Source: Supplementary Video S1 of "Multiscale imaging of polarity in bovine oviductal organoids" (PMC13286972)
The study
The authors grow organoids from luminal cells of the cow oviduct, either embedded in extracellular matrix (ECM; called apical-in, the apical cell surface facing an enclosed lumen) or in suspension after ECM removal (called apical-out), and compare how different imaging methods show them.

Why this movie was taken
It is the ECM-embedded condition of the live-imaging comparison. Luminal cell clusters were seeded in 5 µL ECM domes in wells of a MIRI culture dish and kept at 37 °C, 5% CO2. Single panel, transmitted light (brightfield), no stain or fluorescent marker. The paper states one image every 5 min for 48 h; the clock printed at lower right runs from 18.1 h to 34.7 h in the usable frames. What its zero refers to is not stated. No scale bar is visible.

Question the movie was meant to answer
How do organoids in ECM look and behave over time, in shape, outline and position?

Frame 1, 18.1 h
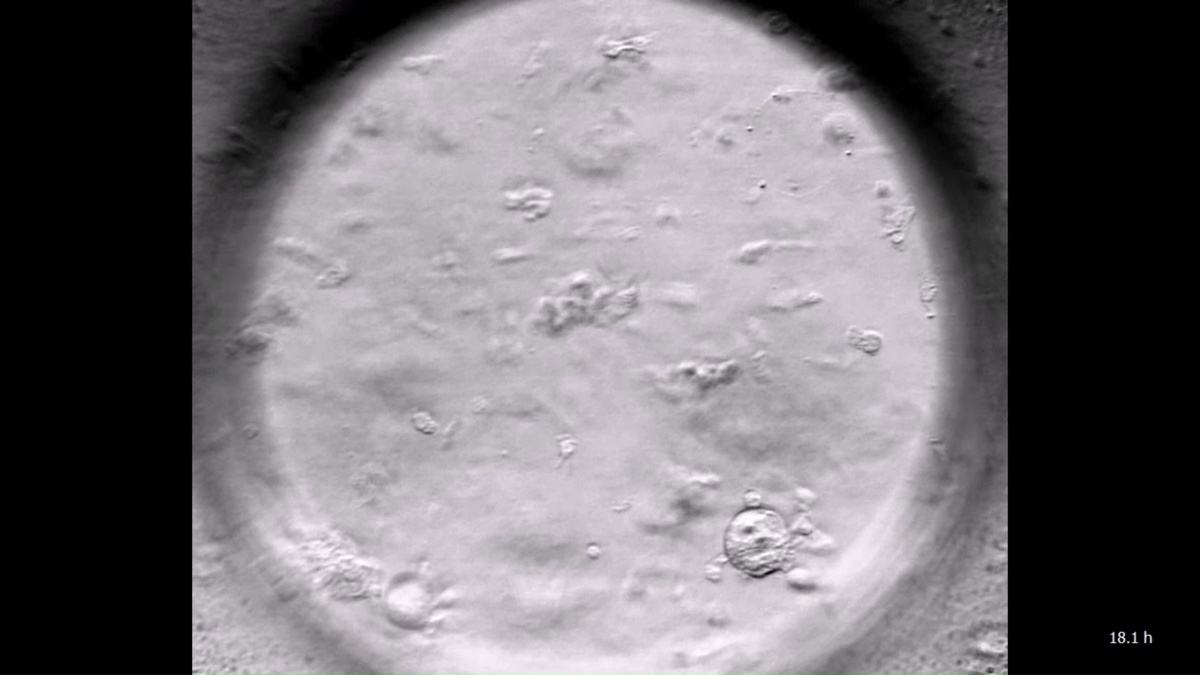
The oviduct's luminal epithelium, a single sheet of secretory and multiciliated cells, is being rebuilt here from small clusters held in an ECM dome. In other epithelia, integrins binding laminin and collagen set the basal side of each cell against the matrix, while tight junctions seal the apical sides around an enclosed space. Ion transport then draws water into that space and swells it into a lumen, giving the apical-in form. The movie asks whether clusters held this way round up, keep a smooth outline and stay in place.

At 18.1 h the clusters are at very different stages. Near the lower edge of the well, one has become a compact sphere with a crisp outline and textured interior, flanked by small round cells or buds. A second round body, smooth and clearer inside, sits beside a granular cell mass and is probably a fluid-filled cyst. Most others remain irregular, lumpy aggregates, including the large central one, so they have not sealed into a continuous epithelium or have failed to. Scattered elongated cells may be spreading epithelial cells or stromal carry-over. Many clusters are blurred because they lie at other depths in the gel. Brightfield shows outlines but cannot confirm polarity, and no cilia are resolved.

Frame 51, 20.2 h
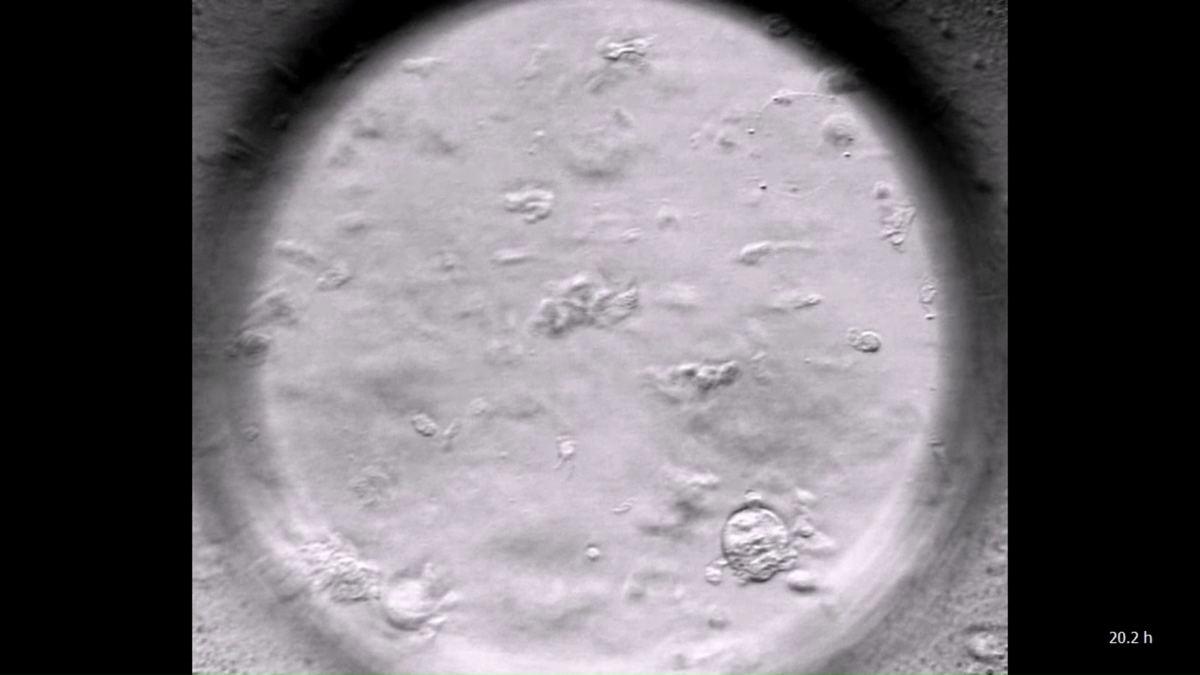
The compact sphere is growing while its contents rearrange, and the matrix holds nearly every cluster in place around it. Over these two hours it becomes about 8% taller and its outline encloses roughly a tenth more area. Its upper border advances towards the small round cell perched on top, which stays where it was and is partly overlapped by 20.2 h. Swelling, cell proliferation or uptake of that neighbour could each do this, and brightfield cannot separate them. A round, granular body about a third of the sphere's width also stands out in the upper right from about 18.8 to 19.8 h, then fades. Its grainy interior fits a rounded cell better than clear fluid. The lower border becomes lumpier.

The neighbouring probable cyst keeps its rounded lower edge and its height, but its upper rim fades and its right side becomes irregular. Since it does not shrink, I see no evidence that it has leaked.

Near the right edge, one small cluster changes its relief mainly in the first hour and looks a little rounder, probably as its cells shift against each other. The large central aggregate and most other irregular clusters hardly change, showing no sign of rounding or opening a lumen.

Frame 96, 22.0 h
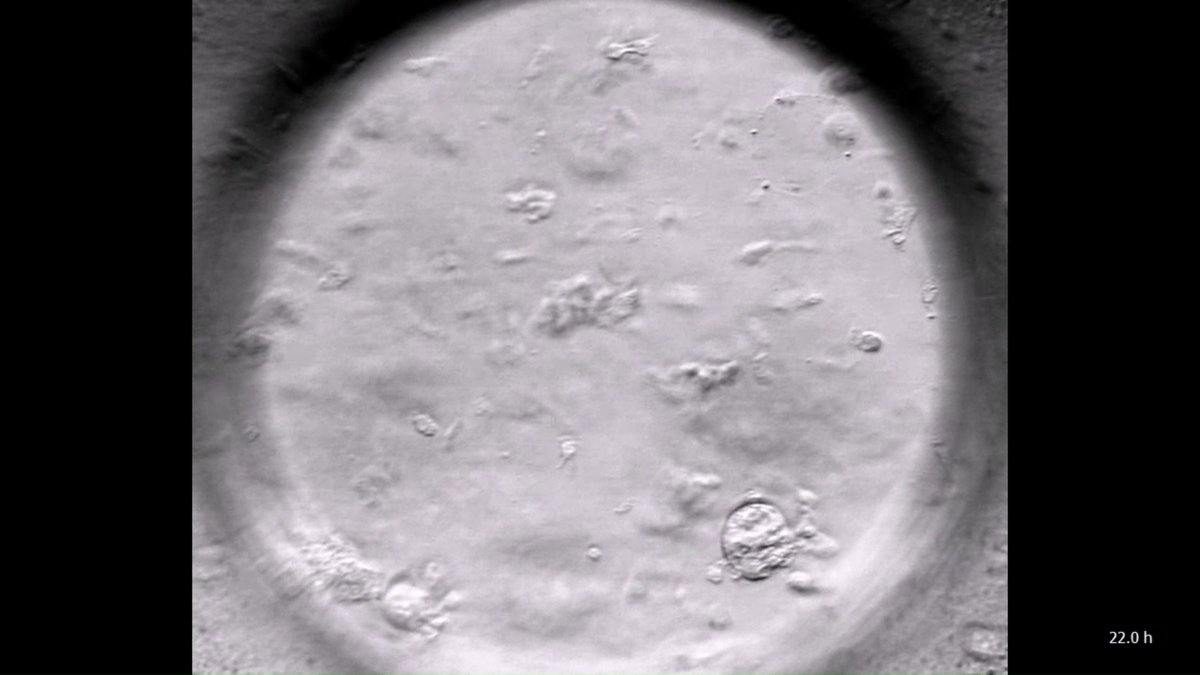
The compact sphere keeps reorganising and is still enlarging slightly, mostly in height, by about another 4%. The gain is small enough to come from swelling, added cells or both, and no fluid space can be identified. Its interior relief differs at every step, with abrupt jumps at about 21.3–21.8 h, so some movements take only minutes. The lumpy part of its border, along the underside at 20.2 h, is mostly on the lower right by 22.0 h, leaving a smoother rim on the left and below. Slow rotation of the epithelium, seen in other matrix-grown organoids (PMC7903752), would fit, but so would local cell sorting, because no single feature can be followed around the sphere. The small round cell on top is now reduced to a shallow cap above the advancing border, and the gap to the nearest right-flank cell narrows.

The probable cyst looks more lobed on its right and lower sides but keeps its height, so a change in its surface or depth fits better than loss of fluid. The small cluster near the right edge changes relief again without opening a visible lumen. The central aggregate and most others stay anchored and irregular.

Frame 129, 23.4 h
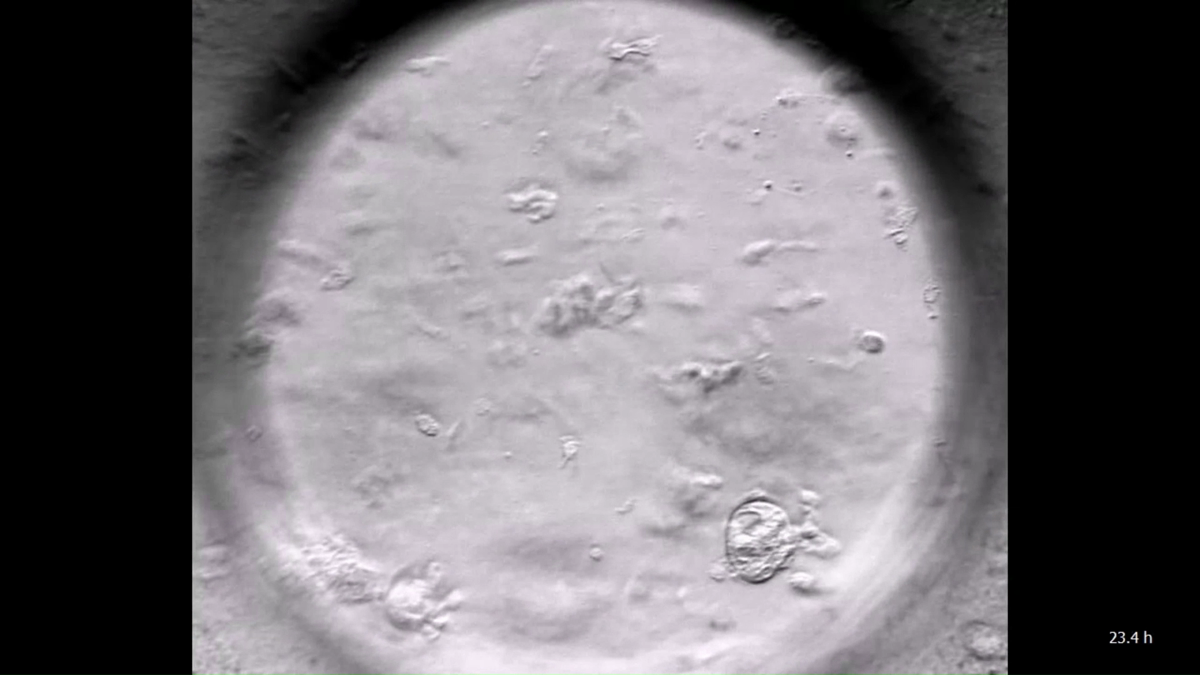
The compact sphere lengthens while narrowing slightly, so it changes shape without clearly enlarging in this interval. Already a little taller than wide at 22.0 h, it reaches a height about a quarter greater than its width by 23.4 h. Its cells are probably redistributing tension or position rather than inflating a lumen. The coarse, granular interior gives way to curved ridges, including an arc in the upper left, which could be a folded epithelial wall, the edge of a rounded cell or packed cells seen from a new angle. The lumpy lower-right border is less distinct, which rotation or local rearrangement could explain equally well. The cell on top is now only a low mound, and the right border comes into contact with the nearest flanking cell. Brightfield cannot tell incorporation from simple overlap.

The small cluster near the right edge looks rounder and smoother-edged, consistent with cell–cell adhesion and cortical tension compacting it, but no lumen can be identified. The probable cyst remains lobed at an unchanged height, giving no sign of fluid loss or gain. The central aggregate and most other clusters keep their irregular forms; the slight shift shared by the whole field is stage or gel drift, not migration.

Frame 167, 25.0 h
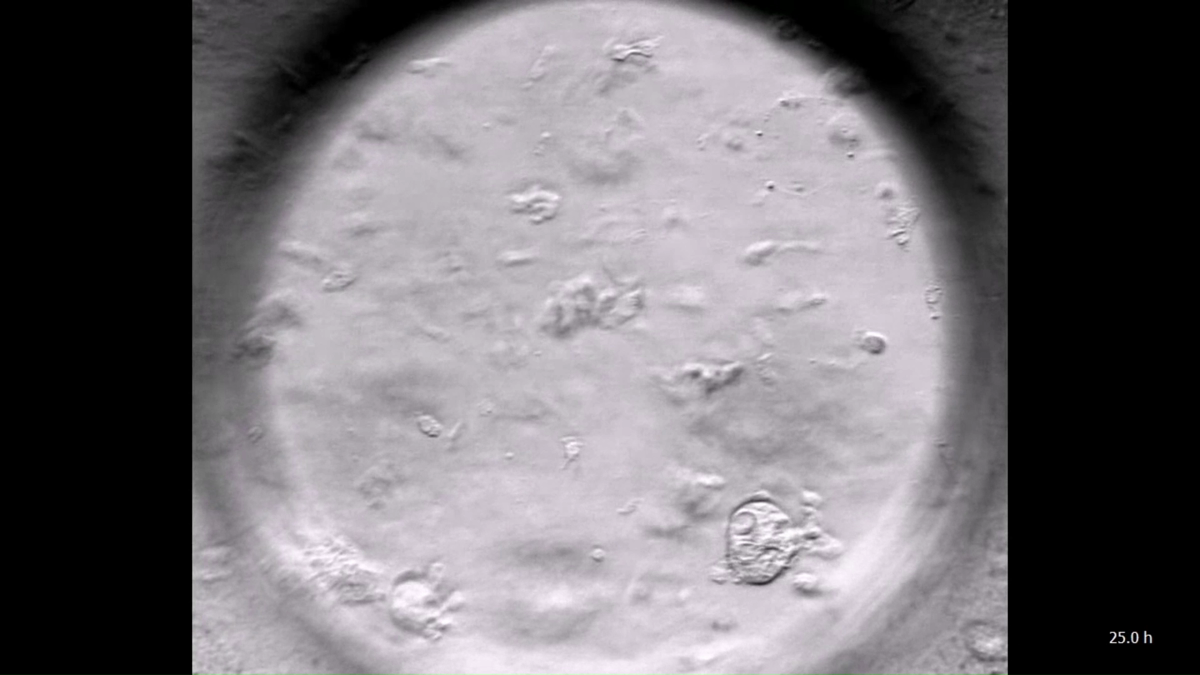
The compact sphere continues to rearrange internally, and a round, rimmed compartment has come into view in its upper left part. The arc there becomes a rounded hollow by about 23.9 h and a distinct ring by 25.0 h, about a third of the sphere's width. The ring could be a small fluid-filled lumen or vacuole, a rounded or extruded cell, or a fold seen end-on. Brightfield cannot show whether its lining is apical. If it is a lumen, it is still local, because the rest of the interior stays ridged and the organoid does not enlarge. Its left side also straightens and its lower left becomes more angular, so tension at the border is probably uneven, and simple rotation of a rigid ball would not explain this.

The probable cyst shows a smoother, rounder rim on its left, appearing rather abruptly after about 24.3 h, while its right side stays lobed. Its height increases only slightly, so the change may be surface rearrangement or a shift in depth rather than refilling. The small right-edge cluster and central aggregate stay anchored with little change.

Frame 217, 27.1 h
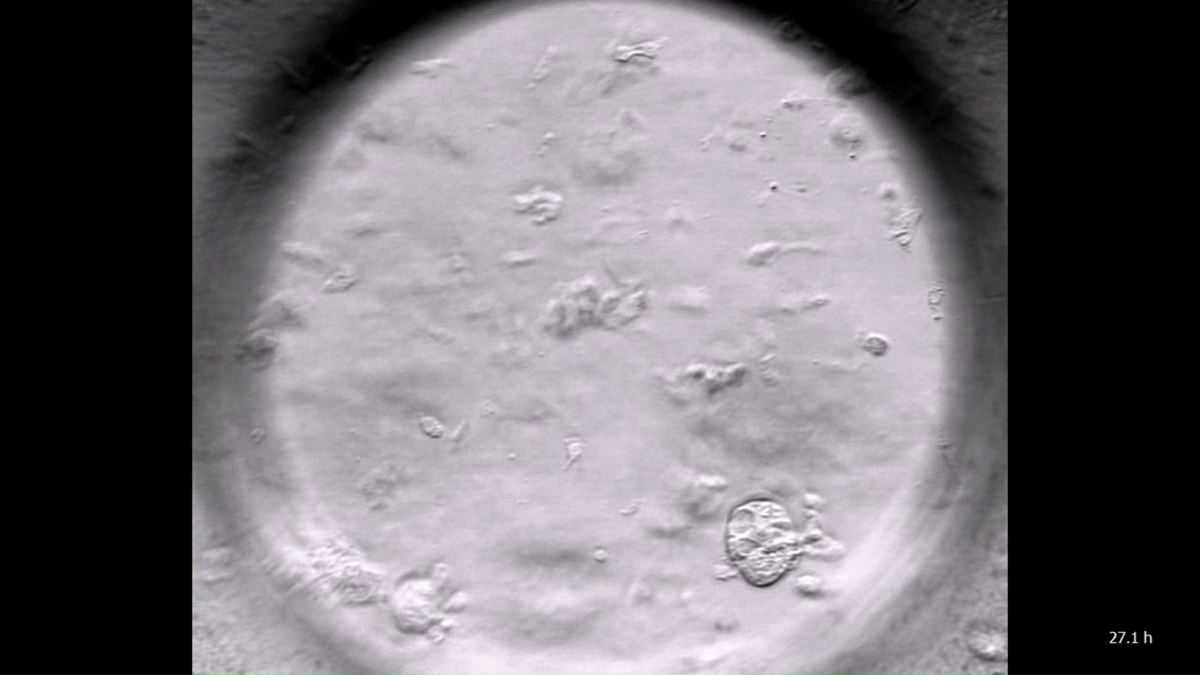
The compact sphere appears to be dividing its interior into several compartments while growing slightly, by about 5% in height and a little in width. The rimmed compartment in its upper left stays in that quarter throughout, becoming broader and less crisply ringed. A second shallow hollow becomes clear beneath it about midway through the interval, with curved partitions between them by 27.1 h. In other matrix-grown epithelia, several small lumens open separately and later fuse into one (PMC12238380), which would fit. Large vacuoles, rounded cells or folds could look the same, and I see no fusion. The compartment's persistence makes a passing fold less likely, and its steady position argues against fast whole-body rotation here.

The sphere's angular lower left also rounds into a smoother oval, so border tension has probably evened out. The last trace of the cell on its top disappears, probably overlapped or taken in, while the right-flank cells stay recognisable beside it.

The probable cyst ends more textured and lobed on its right without shrinking, so its surface or depth is changing rather than its volume visibly falling. The small right-edge cluster shifts only its relief, and the central aggregate remains anchored and irregular.

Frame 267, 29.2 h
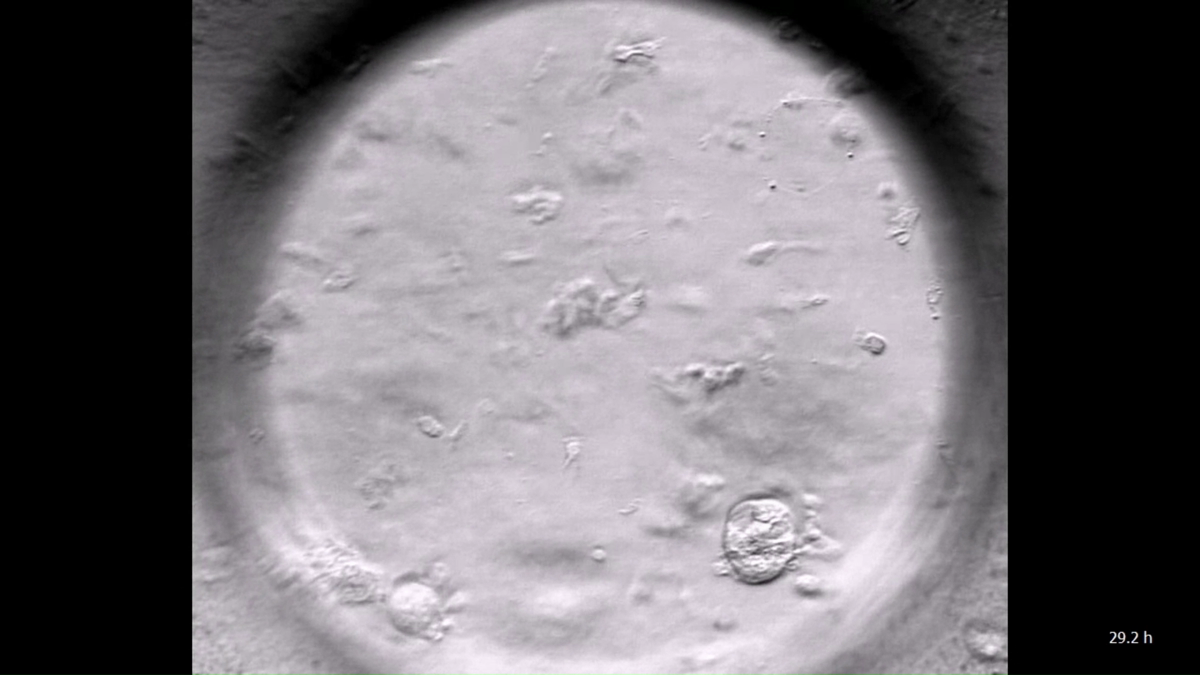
The compact sphere does not keep the compartments it seemed to be forming; its interior reorganises again inside an outline of nearly the same size. The upper-left hollow fades first, by about 27.6 h, and the one beneath it stays rounded until about 28.2 h. A rimmed feature then occupies the upper part from about 27.7 to 28.9 h, and another rounded one comes into view on the right from about 28.4 h and is still there at 29.2 h, around a granular core. That weakens my reading of stable separate lumens. Cell rearrangement, folding or slow rotation carrying features out of focus fits better, although small lumens could also have closed or merged unseen. A smoother band lies just inside the left border; it may be the epithelial wall, but brightfield cannot confirm it.

A small, crisply ringed body becomes distinct on the lower right border from about 27.7 h. It could be a rounded or extruded cell, or a neighbour coming into focus.

The probable cyst becomes rounder and smoother again without a clear change in height. The small right-edge cluster now shows a ring beside a bulge on its left, perhaps a rounded cell or tiny cavity. The central aggregate stays anchored and irregular.

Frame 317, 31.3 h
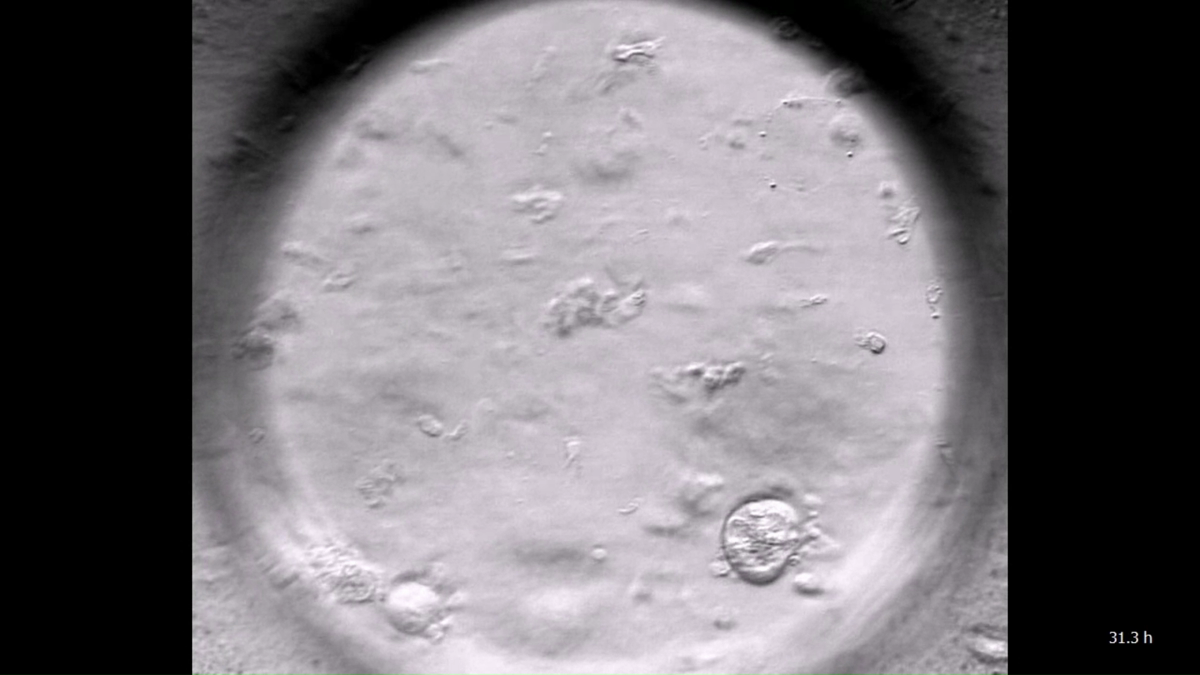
The compact sphere again opens and loses a rimmed compartment, this time at mid-left. The feature emerges by about 29.5 h, is a clear ring at 29.7–30.5 h, fades by 30.9 h and is no longer a distinct ring at 31.3 h. A feature lasting less than two hours is more likely a rounded cell, a transient vacuole or microlumen, or a fold turning through focus than a stable central lumen. A rounded dividing cell would also fit that duration, but I see no chromosomes or daughter cells.

By 31.3 h the organoid is about 7% wider at an unchanged height, with a smoother band along its left and lower border around a finely ridged core. This could be an epithelial wall around packed or folded contents; the size change is too small to show lumen inflation.

The probable cyst keeps its rounded, smooth body and its size. The small right-edge cluster retains its ring, now more distinct from the adjoining bulge. The central aggregate stays anchored, but its left part thins and separate small round bodies begin to show in it. It may be losing or tightening cells, though a slow change in depth across the field could contribute.

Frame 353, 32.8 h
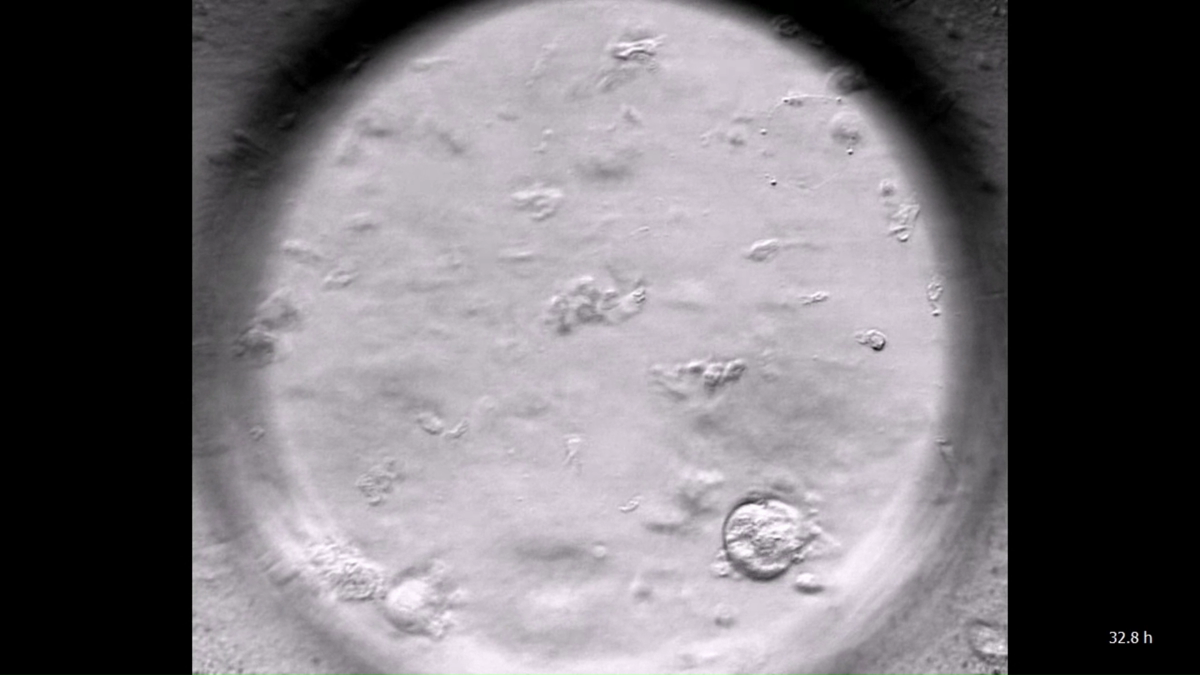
The compact sphere rounds up by drawing in its lower pole while its contents keep rearranging, and no lasting lumen opens. Still taller than wide at 31.3 h, it has a tapered lower end that shortens abruptly at about 31.6 h, and by 32.8 h it is about 8% shorter and nearly circular. Its area does not increase, so its border is probably evening out its tension rather than stretching under fluid pressure. A small loss of fluid or a tilt of the organoid could also shorten it. The smoother band along its left and lower border narrows as coarse, lumpy texture spreads towards the rim. A stable epithelial wall should have kept its thickness, so my reading of that band as the wall is weaker; cells shifting through the focal plane, or slow rotation, could explain the loss. By 32.8 h its top edge is lumpier, perhaps from locally bulging cells. The right-flank cells remain recognisable.

The probable cyst holds its rounded body for most of the interval, then from about 32.6 h looks more textured and lobed while spanning slightly more height, so it is not visibly deflating and a depth change remains possible. The right-edge cluster keeps its ring and bulge, and the central aggregate stays anchored and irregular.

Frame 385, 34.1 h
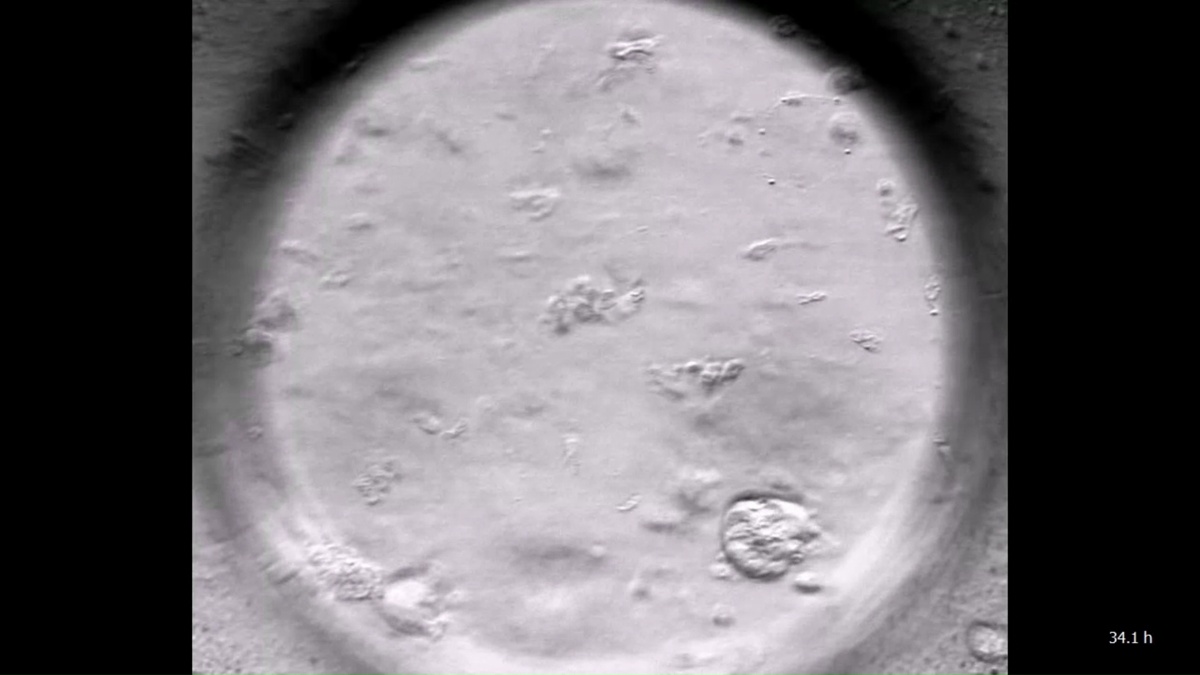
The small right-edge cluster loses its rounded, rimmed part, the clearest change of this interval. The ring is still crisp just after 32.8 h, weakens from about 33.2 h and is a smooth bulge by 33.8 h. The bulge then gives way at about 34.0 h, between one image and the next, to a low, granular, irregular patch. So quick a loss, within about 5 min, suggests a tiny cavity bursting or a rounded cell rupturing or coming away, but no fragment or fluid is seen. Neighbouring clusters stay about as sharp, which argues against a whole-field focus shift. My earlier reading that this cluster was compacting has not held.

The compact sphere also changes shape suddenly at about 34.1 h. A smooth lobe pushes out of its upper right border to the flanking cells, making it about a tenth wider, while its contents turn into coarser lumps. Local bulging of cells, a fluid pocket or joining with a flanking cell could each produce the lobe; no lumen can be confirmed.

The probable cyst stays lobed without losing height, so I see no evidence that it collapses. The central aggregate stays anchored and irregular.

